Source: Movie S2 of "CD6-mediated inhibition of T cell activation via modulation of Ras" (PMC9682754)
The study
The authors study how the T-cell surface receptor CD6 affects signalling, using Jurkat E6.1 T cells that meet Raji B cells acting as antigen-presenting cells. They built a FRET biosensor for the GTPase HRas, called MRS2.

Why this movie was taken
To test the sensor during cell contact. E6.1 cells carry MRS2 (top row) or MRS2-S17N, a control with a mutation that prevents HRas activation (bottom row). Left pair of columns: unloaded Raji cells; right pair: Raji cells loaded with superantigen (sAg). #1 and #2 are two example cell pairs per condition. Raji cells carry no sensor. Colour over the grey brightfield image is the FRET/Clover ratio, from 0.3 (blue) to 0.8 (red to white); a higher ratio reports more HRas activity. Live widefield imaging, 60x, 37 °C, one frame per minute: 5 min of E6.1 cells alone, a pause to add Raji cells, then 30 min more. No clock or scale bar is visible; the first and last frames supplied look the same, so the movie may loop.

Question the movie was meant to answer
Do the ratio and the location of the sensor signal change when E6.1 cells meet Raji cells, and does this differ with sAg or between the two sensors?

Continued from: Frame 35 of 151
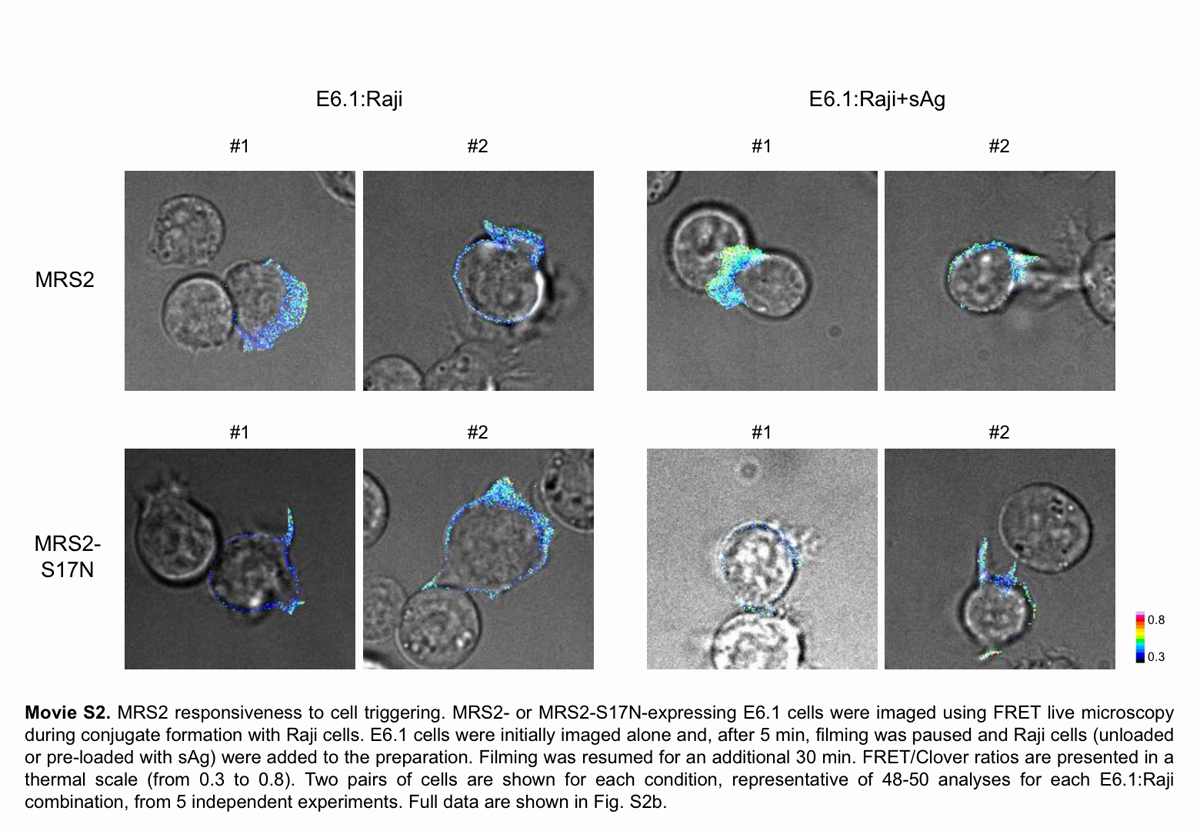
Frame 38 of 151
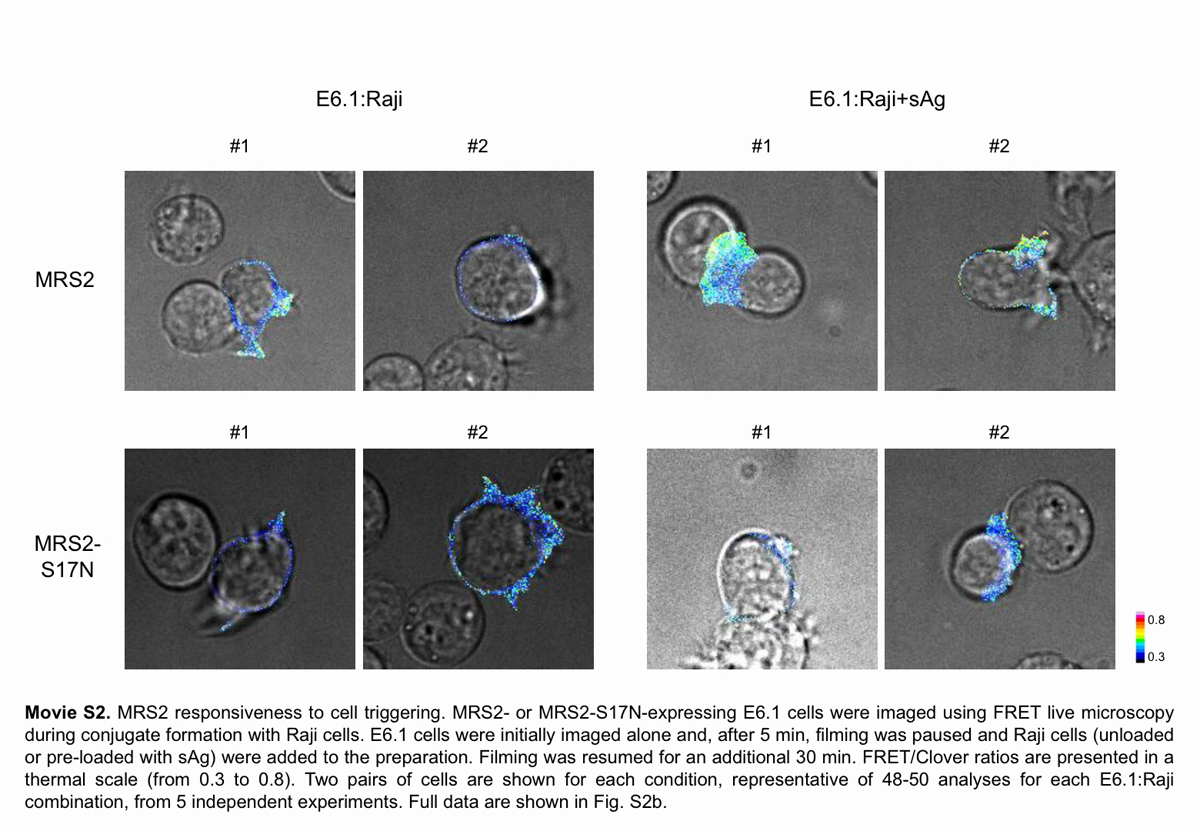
Superantigen contacts now let the two sensors be compared directly: S17N and MRS2 both build folded membrane against a Raji partner, but only MRS2 carries a raised ratio there, and for the moment that rise has weakened. The second S17N sAg cell replaces its narrow arms with a thick, low-ratio band along its Raji neighbour, near 0.38. The first MRS2 cell fuses its two lobes into a broad cap wrapping the contact. Much of the cap is low-to-middle, and its typical ratio has slipped from 0.48 at first spreading to about 0.44; only one corner on the Raji side stays at middle-to-high values. Shared actin spreading probably gathers both sensors. The cap may be bringing in inactive HRas with fresh membrane faster than the receptor can load it with GTP.

The second MRS2 sAg cell elongates and opens two flaps toward its neighbour, one reaching middle-to-high ratios. No rise came with first touch, so triggering may have lagged, although this cell raised its ratio untouched before.

Without sAg, the first MRS2 cell collapses its crescent into two pointed processes, and the second resorbs its ruffles and rounds up at low ratios. Contact-focused sensor is not sustained there.

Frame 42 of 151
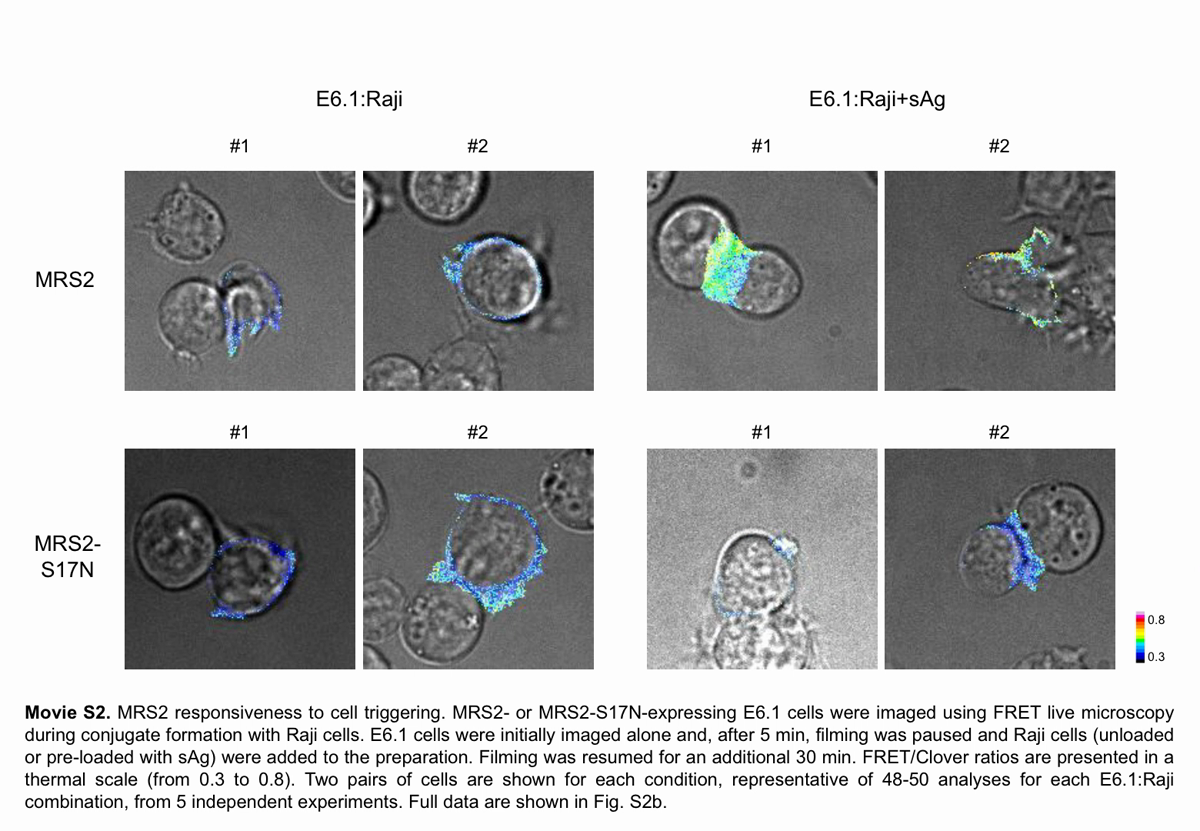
HRas activity recovers and passes its earlier level at the first sAg MRS2 cell's synapse while the contact consolidates. The T cell tapers toward the Raji cell, and its irregular cap tightens into a broad band. The ratio there climbs within one imaging step from about 0.44 to 0.49, with more high values along the Raji-facing edge. Sustained receptor triggering probably keeps GTP loading ahead of hydrolysis.

The second S17N sAg cell presses a similar but narrower band against its partner and stays low, so flattening membrane at a synapse does not by itself raise the ratio. The second sAg MRS2 cell thins its flaps at the contact while middle-to-high values extend along one flank, so its elevation is less synapse-restricted.

Without sAg, the second S17N cell moves its folds from one side to the Raji cell it has been touching, reaching low-to-middle ratios. Focusing thus needs neither superantigen nor HRas activation, and such modest ratios lie within background. The first unloaded MRS2 cell's process tips fall back toward low.

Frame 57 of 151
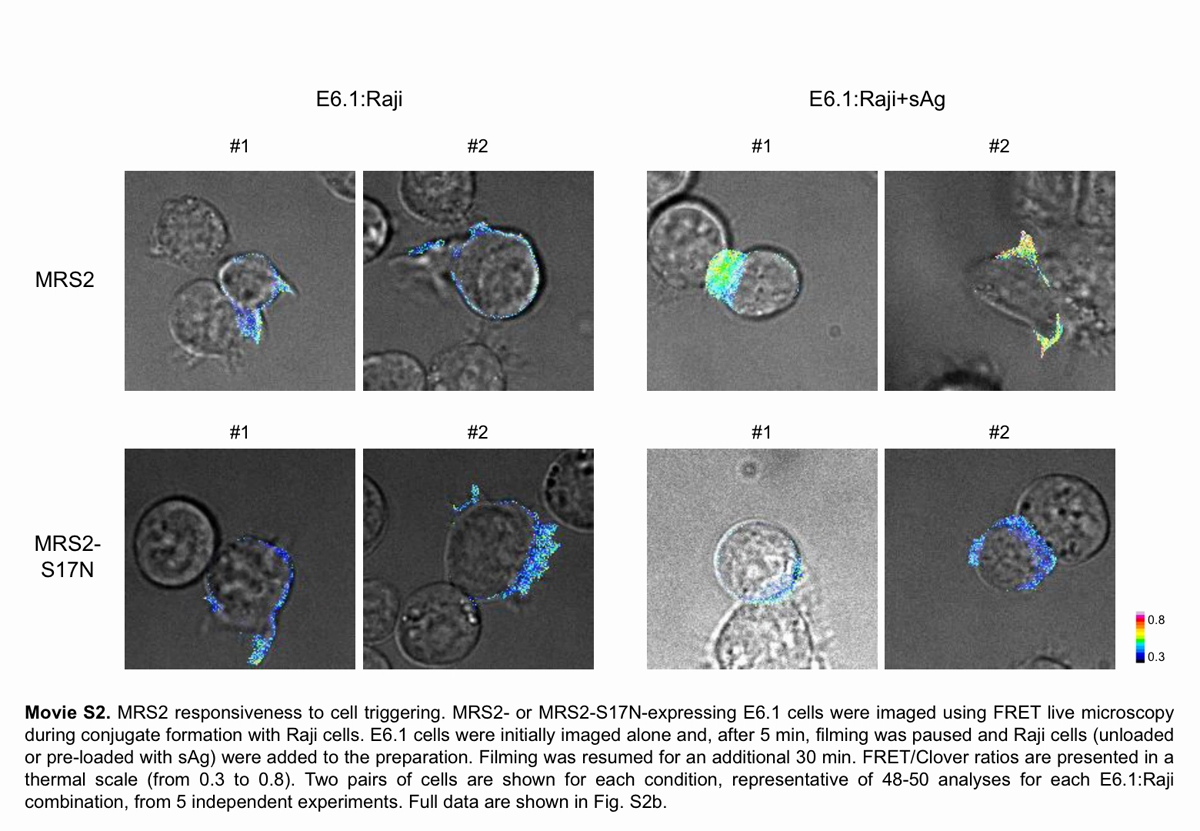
Superantigen contacts are now sustaining HRas activity, while contacts without it fail to hold sensor-bearing membrane. The first sAg MRS2 cell rounds up and compacts its band into a shorter cap. Its ratio is not steady: it dips near frame 46, reaches middle-to-high values across most of the cap near frame 54 and is back at middle with higher flecks a minute later, always above its resting level. The second withdraws signal from its rear flank and concentrates it along the Raji-facing edge and in two corner protrusions, which climb to high ratios. Its elevation, which I called less synapse-restricted, is therefore now contact-oriented, although thin protrusions may exaggerate the ratio.

S17N sAg cells stay low: the first settles a patch against its Raji cell, while the second keeps its contact but spreads ruffles around its sides. S17N may destabilise focusing by sequestering exchange factors, but two cells cannot show this.

Without sAg, the second S17N cell soon moves its folds off the Raji contact to a free side, so its focusing was transient. The second MRS2 cell extends toward a neighbour, then largely retracts, staying mostly low; adhesion without receptor triggering probably gives actin no lasting direction.

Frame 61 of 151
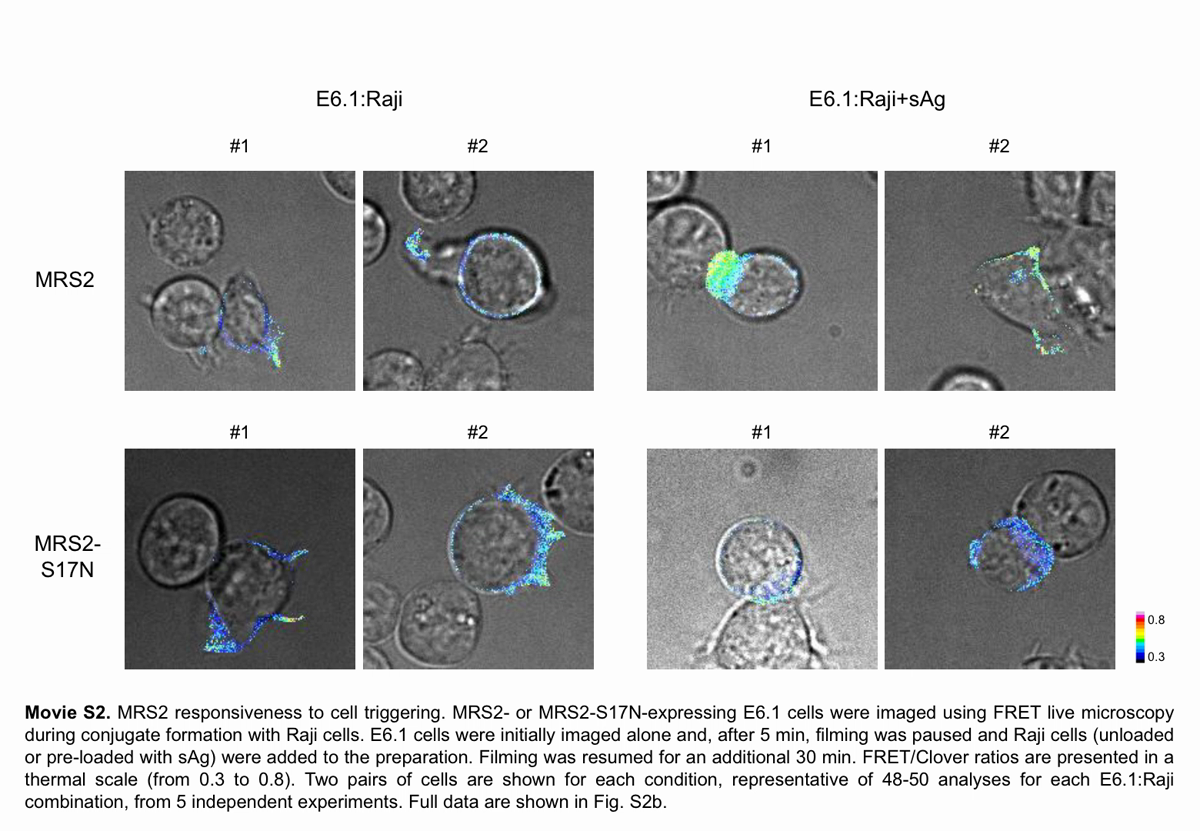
The second sAg MRS2 cell loses part of its high signal in this minute while the first keeps its level, probably because one contact is still being reshaped and the other is compact. The first MRS2 cell keeps its cap against the Raji cell near 0.49 with higher flecks, as expected if receptor-driven GTP loading balances hydrolysis. The second draws in its corner protrusions within one imaging step, and its ratio falls from about 0.56 to 0.49. Its Raji-facing edge still carries most of the signal, so the peak belonged partly to the protrusions. Ras GAPs could explain the drop, as could the loss of thin, dim membrane. The first cell's cap fell almost as much a minute earlier without changing shape, so a drop of this size need not mean an unstable synapse.

S17N sAg cells keep their contact patches low. Without sAg, the first S17N cell sends out a broad process and two spikes, one with a high-ratio tip, confirming that such tips can mislead. The first MRS2 cell elongates beside its partner and replaces its contact-edge ruffle with a tapered process on its free side, so adhesion still fails to anchor sensor-rich membrane.

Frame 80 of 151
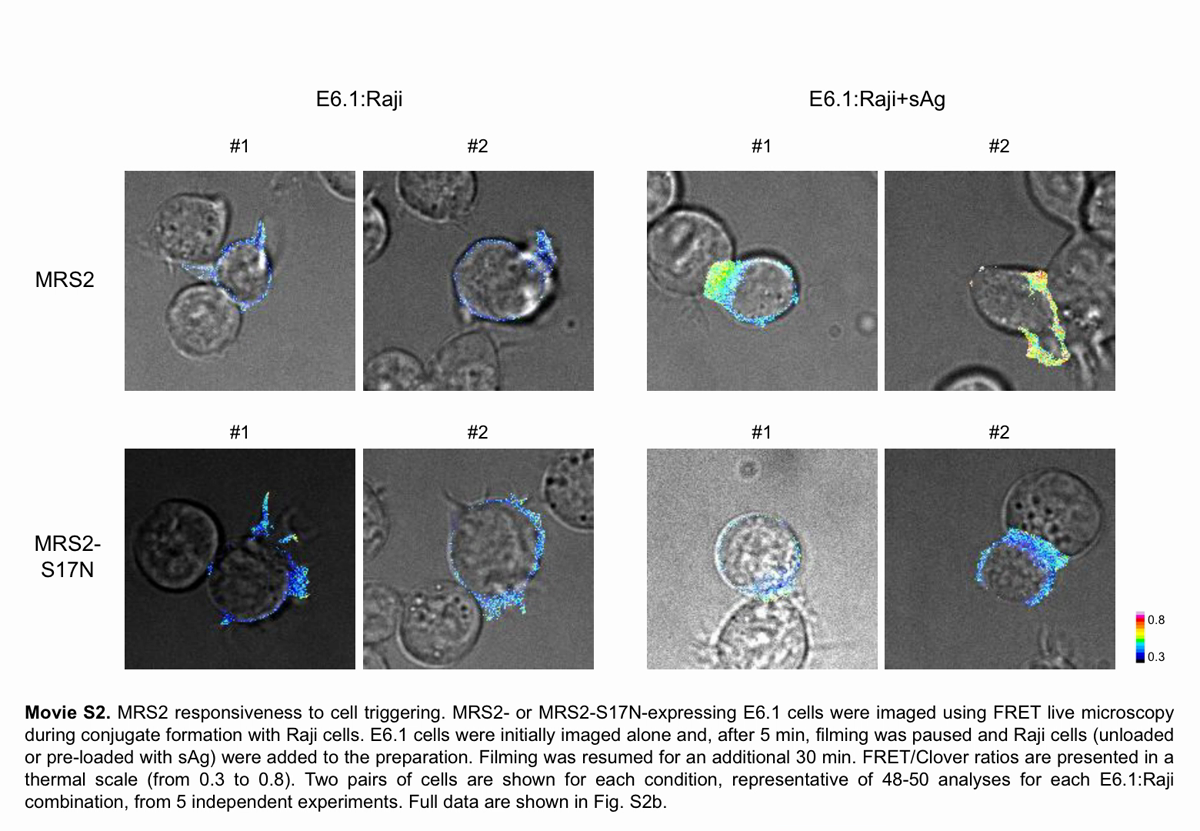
The second sAg MRS2 cell is now turning its unsteady contact into a strongly signalling synapse. After the earlier drop, its upper corner recovers first. Its broken edge signal then joins into a continuous Raji-facing band that ends in a looped protrusion, with middle-to-high ratios and the highest in the corner. Because the rise spans the edge, it is harder to blame on thin tips. Renewed receptor triggering probably drives both actin spreading and GTP loading. The first sAg MRS2 cell holds its cap, highest on the Raji side, but its ratio climbs to about 0.56 near frame 72 and settles back to about 0.48. Its free rim rises and falls with the cap, so these swings may reflect the whole cell or focus rather than the synapse alone.

The second S17N sAg cell regathers its ruffles into a contact band that stays low to low-to-middle. This weakens my suggestion that S17N destabilises focusing.

Without sAg, the first MRS2 cell pivots, wedges a process between two sensor-free cells and then rounds up with thin processes, all at low ratios. The upper of these was present before Raji addition, so it is probably another E6.1 cell; touching it and the Raji cell together does not activate HRas. The second MRS2 cell resorbs its process, smooths out, then ruffles on the opposite side, consistent with undirected probing.

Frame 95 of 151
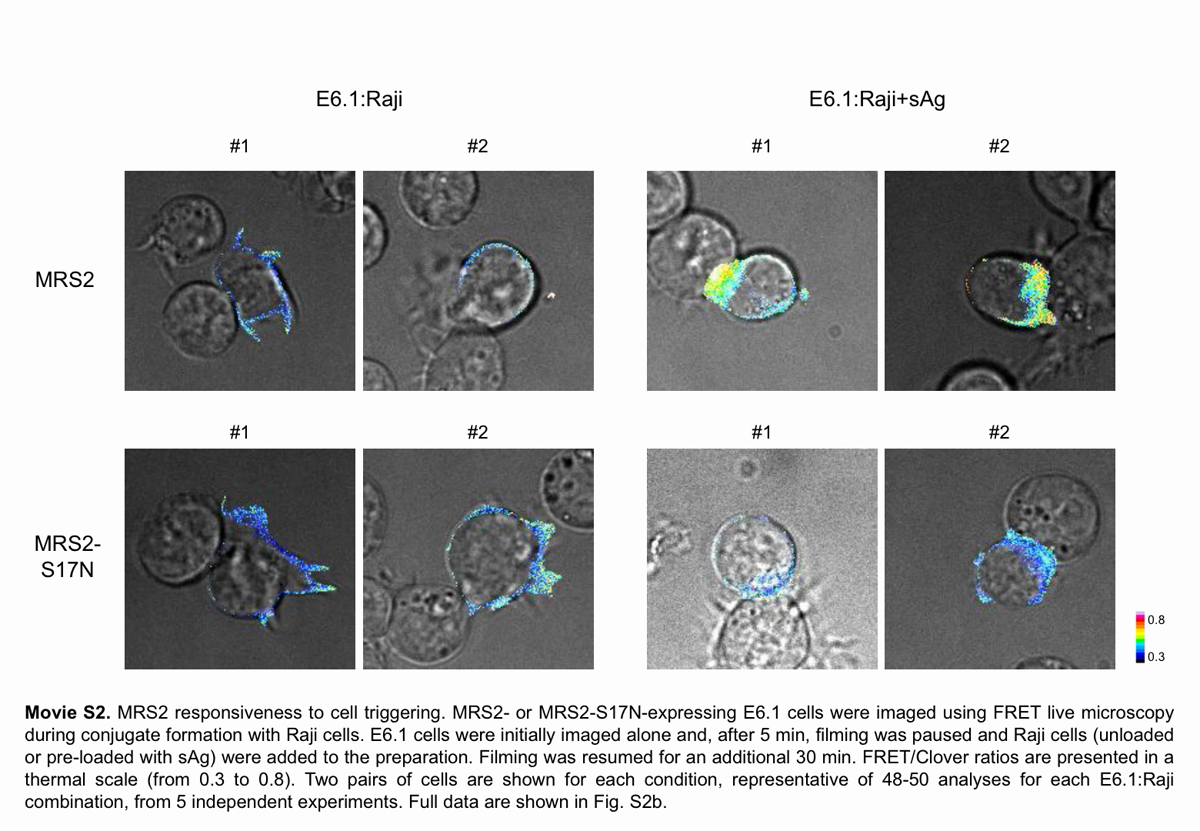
The second sAg MRS2 cell is consolidating its reshaped contact into a compact synapse while keeping HRas active. It draws its looped protrusion in toward the Raji cell over several imaging steps, then rounds up with a broad band pressed along the contact. The band is now mostly at middle ratios, with higher values at its edges. Actin retraction probably gathers this membrane, and continued receptor triggering probably keeps HRas loaded after the loop is gone, so the elevation did not depend on that protrusion.

The first sAg MRS2 cell holds its cap at middle-to-high ratios. It also grows a small process at the opposite pole, at low-to-middle values, so protrusion elsewhere does not dismantle the synapse. S17N sAg contacts persist but stay low.

Without sAg, the second MRS2 cell smooths out, then tapers toward a neighbour below, yet its detectable signal lies on the opposite side, although the contact may be out of focus. The first MRS2 cell shifts its processes between its neighbours and a free side, staying mostly low. Touch alone still fails to organise lasting HRas signalling.

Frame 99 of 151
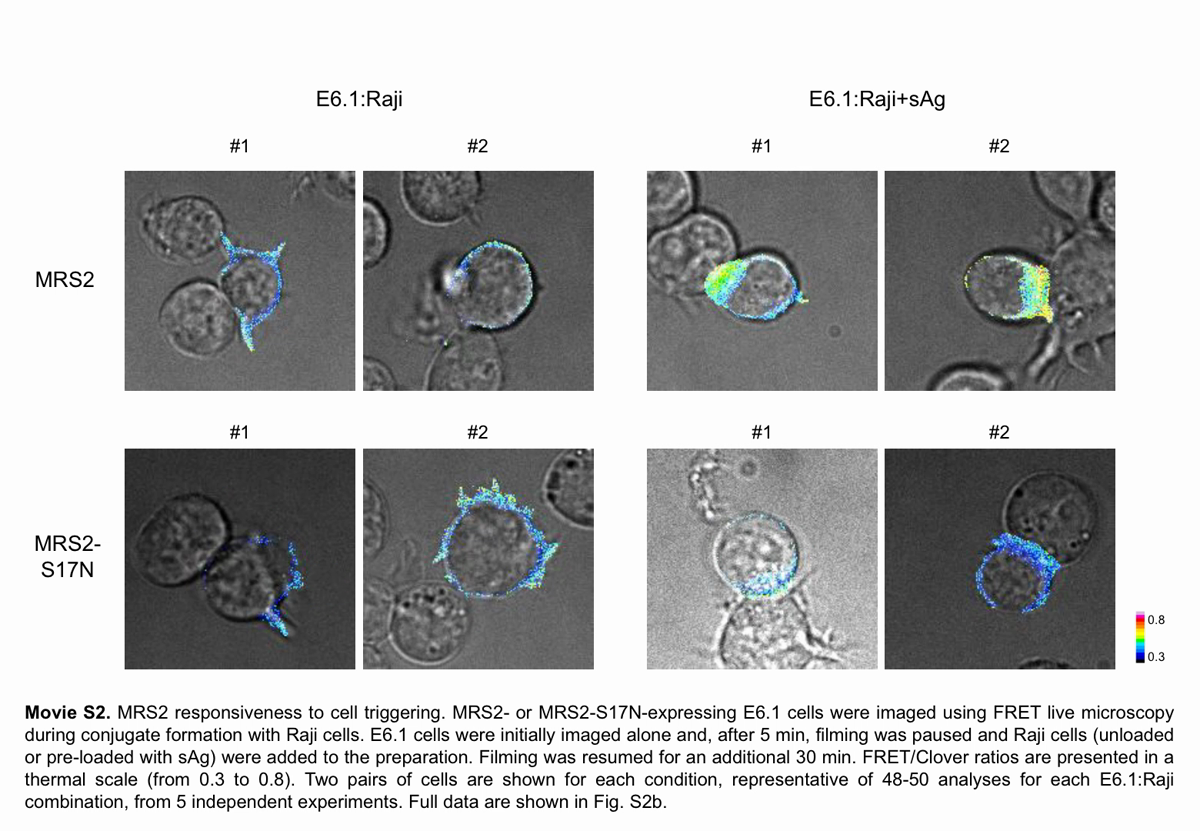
The two superantigen synapses are tightening while HRas stays active, and the S17N control now tightens too without activity. Within one imaging step, the second MRS2 cell narrows its irregular contact band into a straighter strip, with ratios near 0.55 along the Raji-facing edge and about 0.47 behind. That gradient would fit GTP loading near triggered receptors, but the second S17N band has a similar one, from about 0.41 on the Raji side to about 0.36 behind. A sensor that cannot be activated should not map GTP loading, so part of the gradient probably comes from cell thickness, tilt or background. The overall level, not the slope, is what sets MRS2 apart. The first MRS2 cell tapers toward its Raji cell and keeps its cap near middle ratios, slightly below its last peak.

The second S17N sAg cell withdraws side protrusions, rounds up and flattens its band against its partner, at low ratios. Compaction thus probably reflects actin remodelling and needs no rise in sensor activity.

Without sAg, the first MRS2 cell contracts into a compact body with pointed processes, one reaching a neighbour, and the second withdraws its tapered pole. Both stay mostly low. The second S17N cell swaps its one-sided folds for spikes on several sides, consistent with undirected probing.

